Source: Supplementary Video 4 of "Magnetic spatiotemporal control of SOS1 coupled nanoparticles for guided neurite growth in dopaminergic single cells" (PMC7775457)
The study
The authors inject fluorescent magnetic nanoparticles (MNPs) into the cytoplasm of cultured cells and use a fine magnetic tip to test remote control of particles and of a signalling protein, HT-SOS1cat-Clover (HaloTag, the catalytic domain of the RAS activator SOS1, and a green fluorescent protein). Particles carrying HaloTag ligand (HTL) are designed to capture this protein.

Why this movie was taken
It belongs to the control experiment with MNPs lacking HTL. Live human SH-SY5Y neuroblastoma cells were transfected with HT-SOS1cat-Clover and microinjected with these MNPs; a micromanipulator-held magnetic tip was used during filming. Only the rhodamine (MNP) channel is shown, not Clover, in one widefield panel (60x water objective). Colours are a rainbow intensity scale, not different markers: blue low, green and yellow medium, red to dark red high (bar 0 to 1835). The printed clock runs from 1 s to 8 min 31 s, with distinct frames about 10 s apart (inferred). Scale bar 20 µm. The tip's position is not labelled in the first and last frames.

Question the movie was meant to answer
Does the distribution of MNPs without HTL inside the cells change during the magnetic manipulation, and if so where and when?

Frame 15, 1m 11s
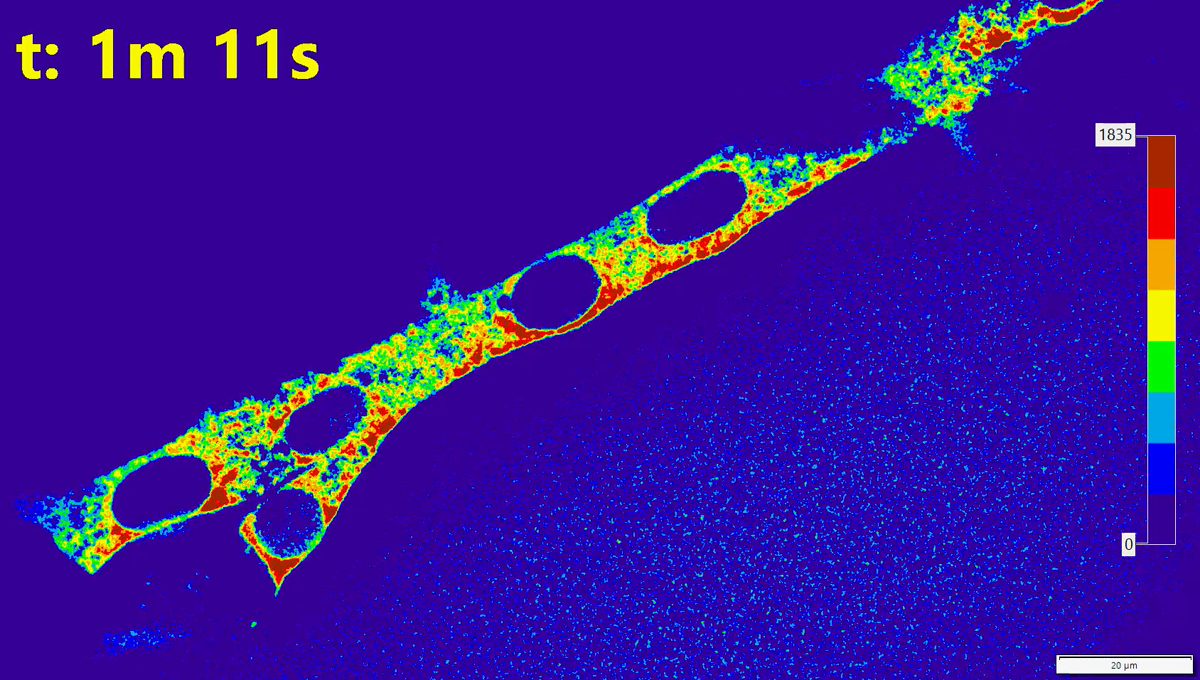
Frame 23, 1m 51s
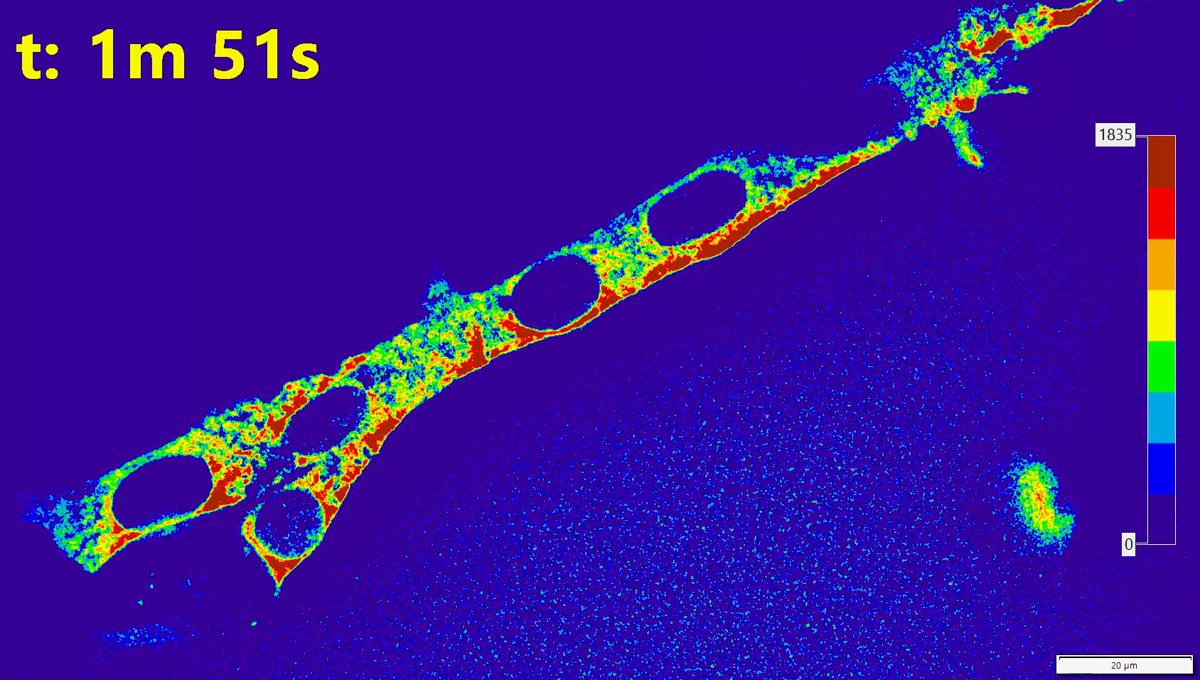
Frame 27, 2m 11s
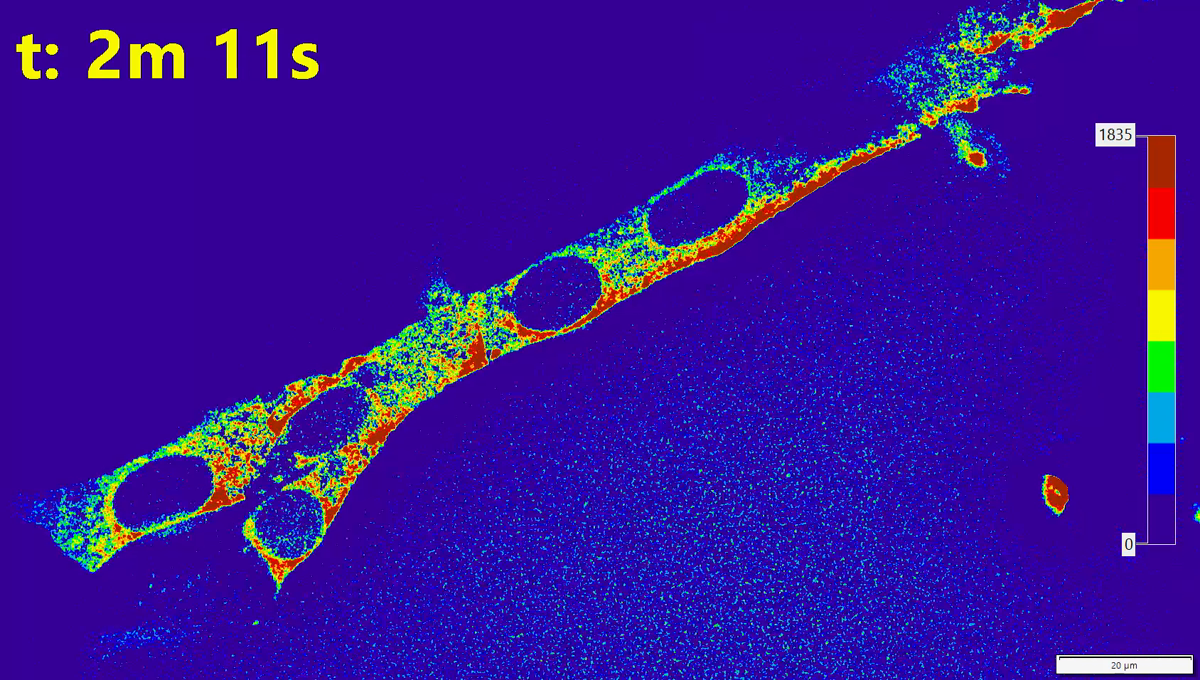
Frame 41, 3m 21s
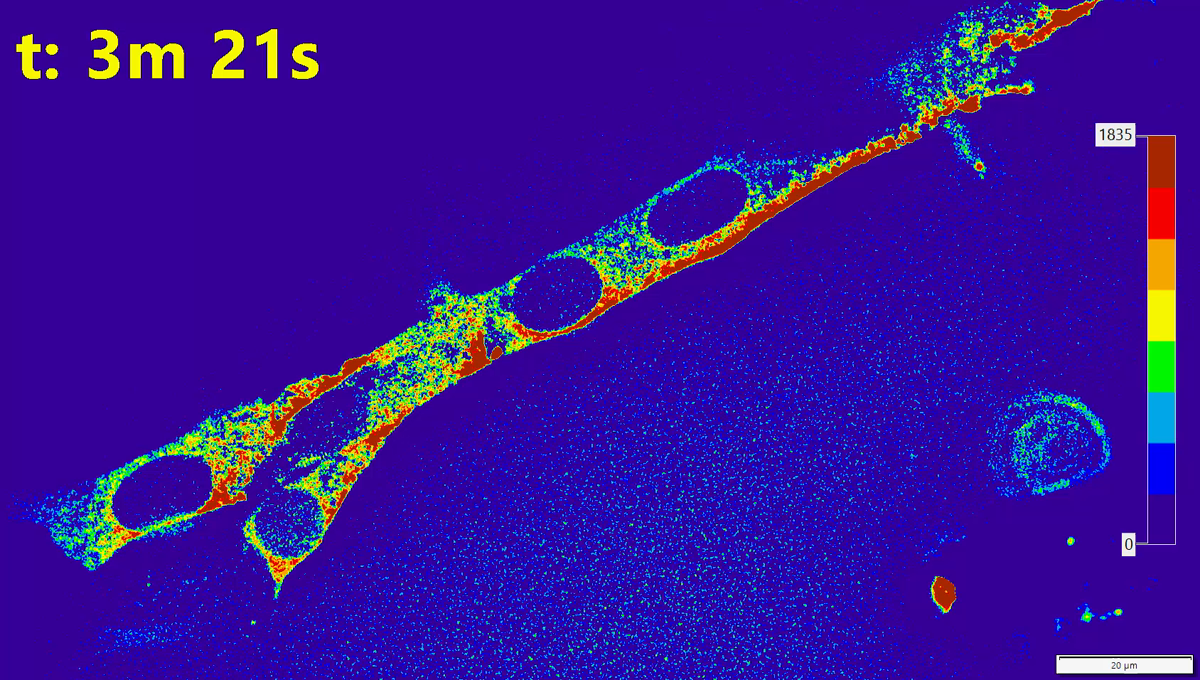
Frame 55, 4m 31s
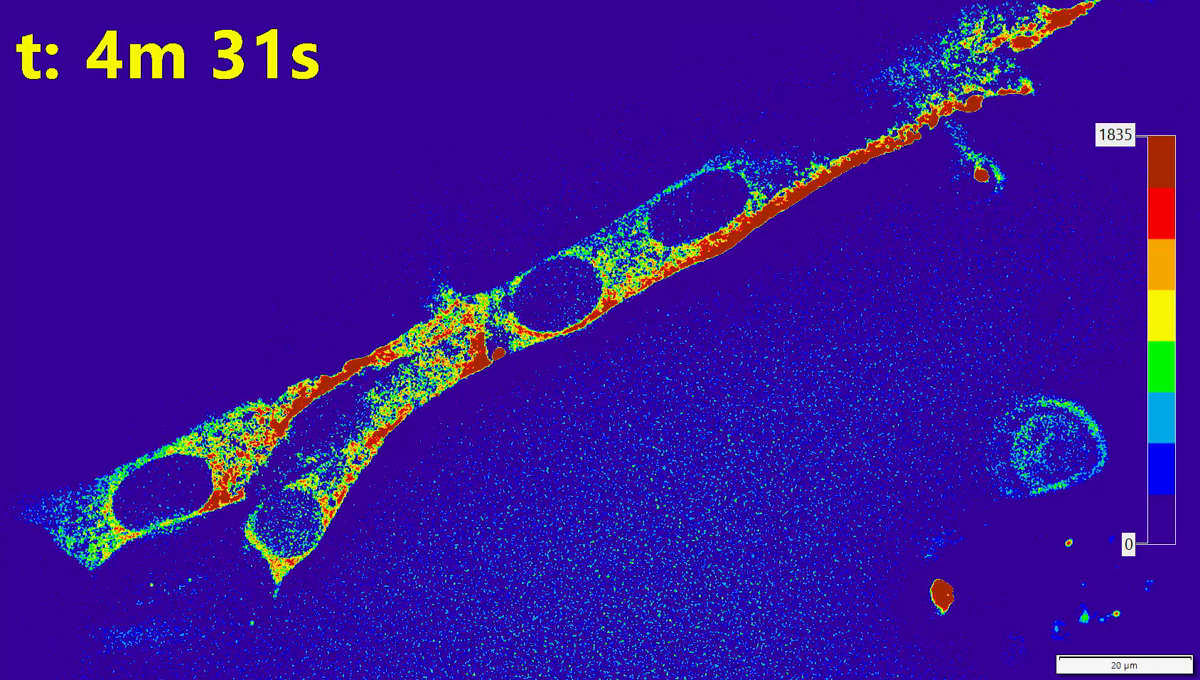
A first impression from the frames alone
The particle-packed end of a process detaches, and the stump then refills. Seen: particles collect as a dense cap at the process end by 2 min 11 s. The cap is present at 3 min 1 s and gone by 3 min 11 s, when a ring lies outside on the tip side (earlier notes). By about 4 min 31 s the same process has a new rounded end bead. From the notes, the companion recording shows a moving HT-SOS1cat-Clover spot on that path. Inference: crowded particles probably pulled off a piece of cell with its cytosol, and the stump resealed, because it keeps gathering particles. The background describes remote control of particles, not removal of cell pieces. The later broad ring need not be the fragment.

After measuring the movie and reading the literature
Magnet pulls off particle-filled end of one process
In one recording, the particle-packed end of one thin cell process disappeared under magnetic pull, was caught part-way to the magnetic tip, and most likely stuck there, while the process it came from gathered particles again within about a minute.

One clear event supports this report: 1 of 4 processes seen gathering particles, in 1 of 2 independent recordings. There is no membrane, rupture or bleed-through control, so enclosure by membrane, resealing and the cause of breakage are untested.

What is seen. A magnetic tip draws injected particles to the near side of SH-SY5Y cells. In the uppermost cell they pack into the end of a tip-facing process as a 1.6-1.9 µm bead. Between 3:01 and 3:11 the bead disappears. Clover shows a compact spot on the path, and rhodamine, clocked one second later, a bright ring 4.6 µm further on. In the next image a broad ring has appeared at the stationary tip; it persists and later moves with the tip. The process then carries a small bead, about 28% of the earlier signal, which climbs back to its 3:01 level, though not its 2:51 peak, in under a minute.

What follows. The particle mass probably left and reached the tip (about 85%). The first reader left the broad ring unassigned; its timing makes it the likely fragment, though ring signal cannot be matched to the loss, and the ring's brightening after 6:41 has another, unknown cause.

What speaks against it. In the with-HTL recording an attached bead also turns into a ring, and its signal falls and recovers within about 50 s. So disappearance and refilling are not proof by themselves; the new ring on an unmoved tip is the deciding difference.

Did cytosol go along? Perhaps (about 60%). Clover at the bead is 11.9 before, 2.6 after and 12-17 later, and did not rise where rhodamine saturated the cell rim. But Clover was only 2-4 while the bead was already large, the flying spot was about three times brighter than the bead, rim Clover rose slightly relative to the cell, and no Clover ring appears on the tip.

The passages and figures read do not report the event. Supplementary Fig. 2 skips this interval, shows the ring at 6:40 without comment, and its legend says that Clover distribution did not change. The nearest paper opened, PMC5006615, already describes agglomerates crossing the plasma membrane and flying to a magnet, read as exocytosis. What remains new is one bead lost from a process end, an accompanying Clover signal, arrival on a tip, and refilling. It is chiefly a caution that such pulls may remove cell material.

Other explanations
1. End stayed attached and only lifted or recoiled, about 10%. FOR: exactly this happens in 1 of 2 with-HTL processes (ring at frames 62-64, compact bead again at frame 66), with a similar recovery time. AGAINST: no ring appears on the tip in that case; here one does and stays. That case also shows that the ring shape is probably defocus, not a hollow vesicle.
2. Pre-existing debris, about 3%. AGAINST: present in one image per channel, exactly when the bead vanishes, on the bead-to-tip path.
3. Naked particle cluster pulled through the membrane without a piece of cell, about 30%. FOR: no membrane label; agglomerates leaving cells towards a magnet are published. AGAINST: Clover accompanies it although these particles lack HTL, subject to the bleed-through caveat.
4. Broad ring is unrelated tip material or reflection, about 12%. FOR: other debris sits on the tip; the ring brightens with streaks after 6:41, which this event does not explain. AGAINST: it appears without tip movement in the image right after the flight. If rival 4 is true, loss of the bead would still need explaining.
5. Drift, edit or scaling artefact, under 2%.
Rivals 3 and 4 overlap with the best explanation, so the values do not sum to 100%.

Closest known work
Nearest: PMC5006615 (opened). In HT1080 cells, several cytoplasmic Fe7C3@C agglomerates moved to the periphery, passed through the plasma membrane, left, and were rapidly carried to the magnet (its Fig. 4; read there as exocytosis). It also reports cells taking up new particles after losing most of theirs. Same: intracellular magnetic material leaves a live cell towards a magnet. Left as new: one injected-particle bead lost from the end of a thin process, a cytosolic-protein signal travelling with it, arrival on a tip, and refilling from within the same process.
PMC8471295 (keyword passages): particles moved inside cells by a magnetic tip; no removal of cell material in those passages.
PMC9965334 (keyword passages): electromagnetic needle, internalised particles; cites membrane destruction in strong fields; no fragment in those passages.
PMC7555211, PMC5962660: only abstract openings seen.

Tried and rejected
- Second loss on the same process at 5:51-6:01: bead 43k to 22k and Clover 13.7 to 1.7, but no flying object, a thread with a flared end appears, and the tip ring gains only 335k to 353k. Not counted.
- Loss from the second process of this recording (filopodium at upper right): its link thins after tip removal, but no transfer is seen. Not counted.
- Hollow vesicle: not needed, an attached with-HTL bead gives the same ring.
- Captured fragment in Clover on the tip: none seen.
- Mass balance between loss and gain: not possible with saturated display data.
- Using dip and recovery as proof: dropped, since an attached with-HTL process shows both.
- Repeated remote cytosol sampling, claimed in the first version: withdrawn, one event does not support it.

